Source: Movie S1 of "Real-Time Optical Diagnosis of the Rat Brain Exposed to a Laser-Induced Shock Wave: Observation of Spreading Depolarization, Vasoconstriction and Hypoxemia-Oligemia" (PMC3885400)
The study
The authors apply a laser-induced shock wave to the brain of anaesthetised male Sprague-Dawley rats, as a model of blast-induced brain injury, and follow the brain in real time with optical and electrical measurements.

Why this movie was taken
To image light scattering across the brain after one shock wave (4 mm diameter, 1.0 J/cm2, about 86 MPa) applied through the exposed, intact skull over the anterior parietal bone of the left hemisphere. The brain is lit through the skull with near-infrared light (800±70 nm) and the diffusely reflected light is recorded with an 8-bit CCD; there is no dye or fluorescent marker. Each frame is a difference image, made with the image taken just after the shock wave as reference: brighter means more light returned than in the reference, darker means less. Single panel. Time zero is the laser pulse, after which the laser target was quickly removed. The small label at bottom left appears to be a frame number; frame interval, scale and image orientation are not stated.

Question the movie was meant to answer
Does light scattering from the brain change after a local shock wave and, if so, where and when?

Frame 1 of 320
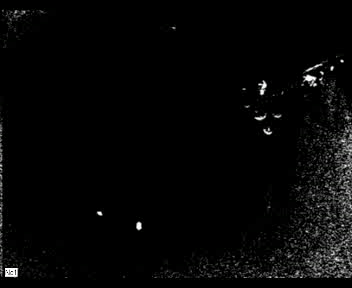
The system is the cortex of an anaesthetised rat, seen through intact skull: densely packed neurons, astrocytes and their processes, fed by pial vessels and capillaries. Neurons keep their membrane potential by pumping sodium out and potassium in, while astrocytes clear potassium and glutamate and vessels match blood flow to demand. Near-infrared light entering this tissue is scattered by cell membranes, mitochondria and other organelles, and partly absorbed by haemoglobin. Near 800 nm oxy- and deoxyhaemoglobin absorb about equally, so the returned light should follow blood volume and cell structure more than oxygenation. When cells depolarise, ions and water shift, cells and dendrites swell, and scattering changes, as other work on brain slices and exposed cortex shows.

The experiment asks whether a brief pressure pulse over the left parietal bone disturbs this balance, and whether any disturbance stays beneath the impact or travels through neighbouring cortex, as a spreading depolarisation would.

At present the cortex cannot be read. An image close to its reference should be uniform and, if both gains and losses are to show, not black; this field is almost wholly black, so far less light returns than in the reference. Most likely the shock wave has not yet been given and the laser target, a light-absorbing black rubber disc in this method (PMC8177106), still covers the skull. The bright spots are probably surface glare.

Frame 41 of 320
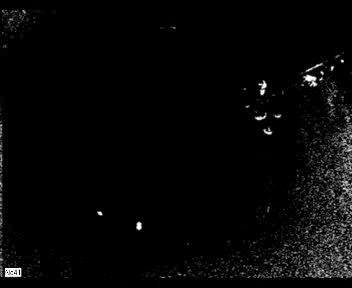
The cortex remains hidden: through frame 41 the field stays black, the bright spots hold their places and the peripheral speckle only flickers. Nothing here reports on neurons, glia or vessels, because the returned light is still far below the reference and any change in the tissue would fall below what the display can show.

This stretch is therefore probably the wait before the laser pulse, with the target in place, and not a quiet period of injured tissue. The steadiness of the spots does show that the head and lighting are stable. Without a frame interval, the length of the wait cannot be given.

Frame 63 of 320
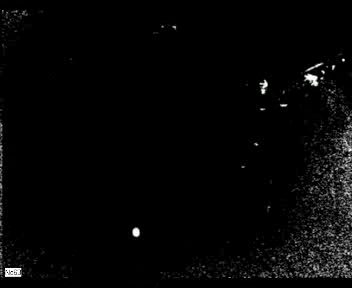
The cortex is still hidden, but something has disturbed the preparation. The bright spots hold still through frame 60; at 61, within one frame, several vanish or shift, new ones appear at separate sites and the largest one swells, and the new pattern then stays to 63. The rest of the field remains black.

Living tissue would not do this: a spreading depolarisation, which in other work moves through grey matter at about 2–6 mm per minute (PMC9714680), would give a continuous region that grows or travels, and would not jump between separate points. A mechanical cause fits better, such as the target, its coupling layer or the skull surface shifting. That could be the shock wave itself or the start of removing the target; the frames do not say which.

No injury signal can be read yet, because returned light is still far below the reference.

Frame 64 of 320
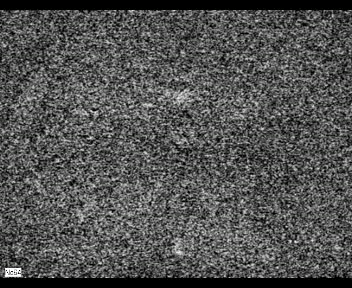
The cortex now comes into view, probably within moments of the shock wave. In a single frame the black field gives way to fine, mid-grey noise, as expected when an image nearly matches the reference. Tissue could hardly do this: swelling or a vascular response would build up in one region or spread from it, not reset the whole field at once. More likely, the laser target had been covering the skull and has just been taken away, so the frames before this one say nothing about injury.

If mid-grey means no change, darkening can now show as well as brightening. Two small patches near the presumed midline are clearly brighter than the noise, and a broader central area is slightly so. Small bright patches on a freshly uncovered, wet skull are probably surface glare, so no tissue response is established. Beneath the impact, neurons and astrocytes may already be under ionic stress, but any change completed before the reference remains invisible.

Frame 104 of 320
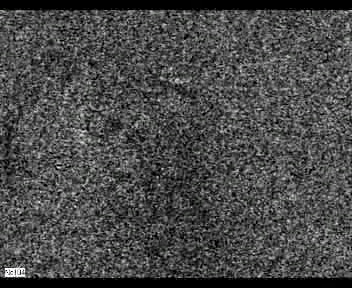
Two neighbouring spots of cortex in one hemisphere begin to return less light, and a broad zone near the presumed midline darkens separately. The spots emerge at about 84–92, lie along an oblique line leading toward the midline, and are distinct by 96–104, while tissue beside them turns slightly brighter from about 92. Dark foci with a brighter surround suggest a local disturbance: leaked or pooled blood would darken the spots, and narrowed vessels with less blood, or altered scattering, could brighten their rim. These are guesses at one wavelength band.

The midline zone is hinted at by 80–84 and deepens in place to 104, with weaker darkening at one lateral edge. No front crosses the cortex. Near 800 nm this could be more blood in pial vessels or the midline sinus, or cells that scatter less; drifting illumination or a drying skull could mimic it.

The bright patches of frame 64 fade over a few frames and match the baseline by 69–71. Frame 70 is entirely blank, as would happen if it were the reference subtracted from itself, so the baseline was probably taken there.

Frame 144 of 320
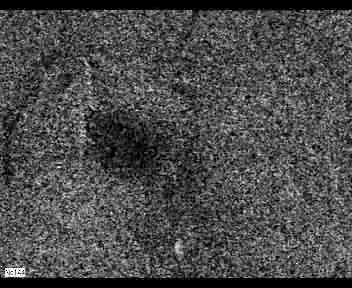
The cortex now mounts a focal response: the two dark spots merge into one patch that returns steadily less light and expands. By 124 they form a narrow oblique band leading toward the midline, and from 131 to 144 this darkens and widens into a broad oval whose two borders along the hemisphere both move outward. A brighter rim comes first: tissue ahead of the patch gains light by about 95–120 and then turns dark as the border reaches it, while a new bright rim is forming on the opposite flank. The opposite hemisphere shows no matching patch.

Contiguous growth with a bright leading edge fits an early spreading depolarisation, in which potassium and glutamate released by depolarised cells recruit their neighbours. In other work on rats, blood volume first dips and then rises strongly as the wave arrives (PMC9714680), which near 800 nm would brighten and then darken the tissue; swelling cells that scatter less may add to the darkening. Bleeding could also make an expanding dark patch, but would not explain a rim that brightens first. Whether the patch lies under the impact cannot be told, as the site is unmarked.

The midline darkening stays in place and looks like a separate, slower change.

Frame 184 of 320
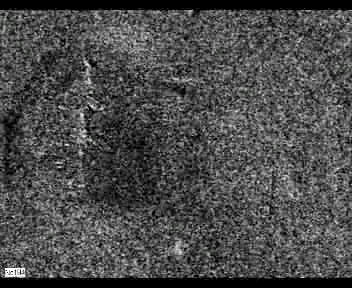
The response is now a wave moving out from its origin in both directions along the same hemisphere, with recovery beginning behind it. The darker front advances steadily from 144 to 184 on one side. On the opposite flank a bright crest appears, strengthens from about 150 and moves away from the origin, and a weaker darkening follows it. The tissue affected first is darkest at about 144–164 and has regained only about a third of its lost light by 184.

A bright crest followed by darkening on both flanks, with the centre recovering, strengthens the case for spreading depolarisation and weakens bleeding, whose blood would stay. The crest is probably the early fall in blood volume or a first scattering change, and the dark phase the later rise in blood volume with cell swelling. Behind the front, sodium-potassium pumps and astrocytes are probably restoring ion gradients.

The strong darkening stops at a sharpening bright line on its lateral side, perhaps a skull ridge or tissue edge. Cortex just beyond it also loses light from about 150, more weakly, so the wave probably continues there under a poorer view. No such change crosses to the opposite hemisphere.

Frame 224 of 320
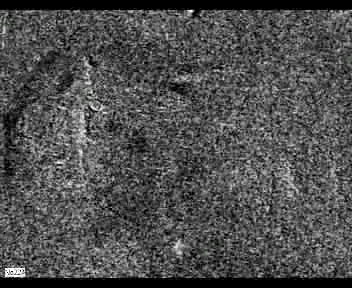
The wave keeps moving toward both ends of the hemisphere, and the cells behind it are recovering. On the darker side, the patch near the origin lightens by 197–204 while its front moves on, preceded from about 200 by a bright crest in the cortex still ahead. On the opposite flank the strong bright crest peaks at about 185–200 and then gives way to darkening from the origin side, so by 224 that flank carries its own weak dark front. The origin crosses its reference level at about 211 and by 224 is slightly brighter than at the start.

The same sequence of brightening, darkening and recovery at successive places supports one self-limiting spreading depolarisation over a fixed lesion. Probably pumps and astrocytes have restored much of the ion gradient near the origin, while narrowing vessels begin to reduce blood volume there, as in other rat work (PMC9714680).

The cortex beyond the lateral bright line has passed its weak dip and brightens too. The two small dark spots remain within recovered tissue, and are not explained by the passing wave; a vessel, slight bleeding or a skull mark could cause them. The curved dark band at the lateral edge stays put.

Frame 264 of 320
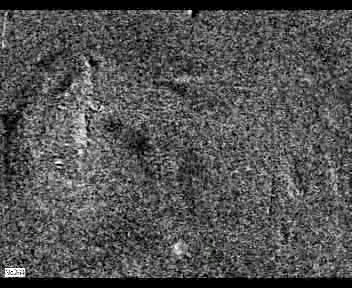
The wave is now leaving both ends of the visible hemisphere, and the cortex behind it overshoots. Darkening is strongest at about 240–245 at one end, where the bright crest had been, and at about 255–265 at the other, so both fronts are still moving as they weaken. By 264 only a trace remains at each end, and no second wave starts.

A broad area around the origin, including cortex beyond the lateral bright line, returns clearly more light than the reference, by roughly half as much as it lost in the wave around the origin. Less blood could explain this, since in other rat work blood volume stays low for an hour or more after spreading depolarisation (PMC9714680). Cells that scatter more could contribute. The opposite hemisphere brightens less and only in part, so slow illumination drift may add a little.

The two small dark spots behave differently: the larger one stays put and becomes darker and wider, with its fainter neighbour toward the lateral bright line. They have no bright partner, as a shifted skull mark should have, which favours pooled or leaked blood or a persistently altered vessel. The midline darkening fades, whereas the lateral edge band persists without advancing.

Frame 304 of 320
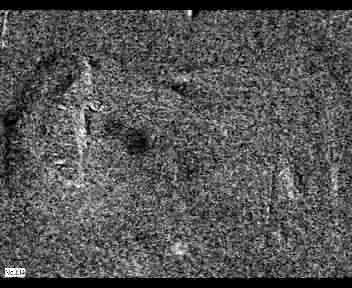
The cortex has passed through the wave and settles above its starting light level, and no second depolarisation starts. The last darkening, at the end of the darker path, sinks into the noise by about 284 and that tissue also turns slightly brighter. The middle of the path and the cortex beyond the lateral bright line stay clearly brighter than the reference, more than matching cortex in the other hemisphere. Lasting vasoconstriction with less blood is a likely cause, although altered scattering is possible and the optics cannot separate them. Cell volume and ion gradients have probably recovered, but this signal does not show that neurons are firing again, and it is not a return to the starting state.

The larger dark spot is the exception: it stays put and becomes a fuller, better-defined disc, with its fainter neighbour still present. Because both appeared before the wave and outlast it, a local lesion such as leaked or pooled blood seems likelier than persistent depolarisation, though a skull mark remains possible. The midline darkening is gone, whereas the lateral edge band persists without advancing as a front.

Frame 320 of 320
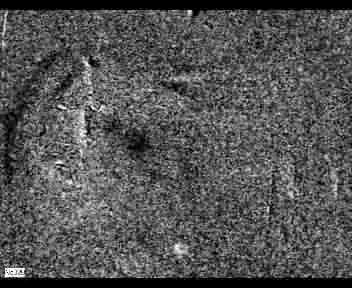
The cortex holds its after-state to the end of the movie: no new front starts, the tissue the wave crossed shows no second darkening, and it stays brighter than the reference along the path and beyond the lateral bright line. That fits neurons and glia that have probably restored their ion gradients after one depolarisation, in tissue whose blood volume may remain low, though neither voltage, ions nor flow is measured here.

The larger dark spot neither spreads nor clears over these frames. Stable leaked or pooled blood would behave this way, but so would a skull mark. A small bright spot near the midline also holds its place; it lies where glare stood at frame 64, so surface glare is the likelier cause. The lateral edge band remains in place.

Overall, one hemisphere carried a single wave outward from a focus in both directions along the cortex, brightening, then darkening, then overshooting to brighter, best explained by spreading depolarisation with its blood-volume response. Without a marked impact site, scale or frame interval, its relation to the shock site and its speed remain open.

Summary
The cortex's neurons and astrocytes hold ion gradients by pumping. If these fail locally, released potassium and glutamate can depolarise neighbouring cells, so the failure spreads. Cell swelling and blood volume then alter returned near-infrared light.

Frames 1–63 probably precede uncovering of the skull and say nothing about injury. Frame 64 shows the cortex; the blank frame 70 is probably the reference itself. Two small dark foci appear in one hemisphere at about 84–104, with a brighter surround, while the presumed midline darkens in place. The foci merge into a band (124) and an oval (144). The wave then runs outward in both directions along that hemisphere. At successive places tissue brightens, darkens about 50 frames later, recovers, and ends brighter than at the start. The origin is darkest at 144–164 and recovers by about 211. Darkening leaves one end by about 260 and the other by about 284. No second wave follows to 320; the two foci persist. A single spreading depolarisation with a blood-volume response explains this best.

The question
Yes: light return changes after the shock wave, as a delayed wave that expands from a focus through one hemisphere. The movie answers this partly. Frames 64–80 give the baseline, 84–144 the onset, 144–184 the two-way advance, 185–284 recovery behind the fronts, and 224–320 a lasting brightening. No matching wave appears in the other hemisphere.

"Where" remains relative, because neither orientation nor impact site is marked; "when" is known only in frames. Scattering cannot be separated from haemoglobin absorption at one wavelength band, and there is no unshocked control. In the paper's second movie, a shock over the middle of the skull gives paired dark waves, one in each hemisphere, again with bright leading edges, so that pattern is not peculiar to this animal. Depolarisation is inferred from the pattern, and changes completed before the reference would be invisible.

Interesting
1. The wave grows from two small dark spots that precede and outlast it (92, 104, 264, 320); the larger one deepens and widens late, then holds steady. Focal bleeds or damaged vessels may have helped trigger depolarisation. Low confidence: a skull mark could look similar, and rats given shock waves of similar pressure through the scalp showed no haemorrhage by eye a week later (PMC8177106). Histology and multiwavelength imaging at the spots would test it.

2. A bright crest runs ahead of the darkening on both flanks (about 95–130 near the origin, 150–200 on the opposite flank, 200–220 farther along the main path). In other rat work, blood volume first dips, then rises, then stays low as a spreading depolarisation passes (PMC9714680), which would give this order near 800 nm. A leading scattering change is the alternative. Simultaneous flow and electrical recording would separate them.

3. Cortex behind the wave, including cortex beyond the lateral bright line where the wave was weak, ends brighter than the reference and brighter than the other hemisphere (224–320). Lasting vasoconstriction is likely, but slow illumination drift may add to it. Laser speckle flow imaging would test it.

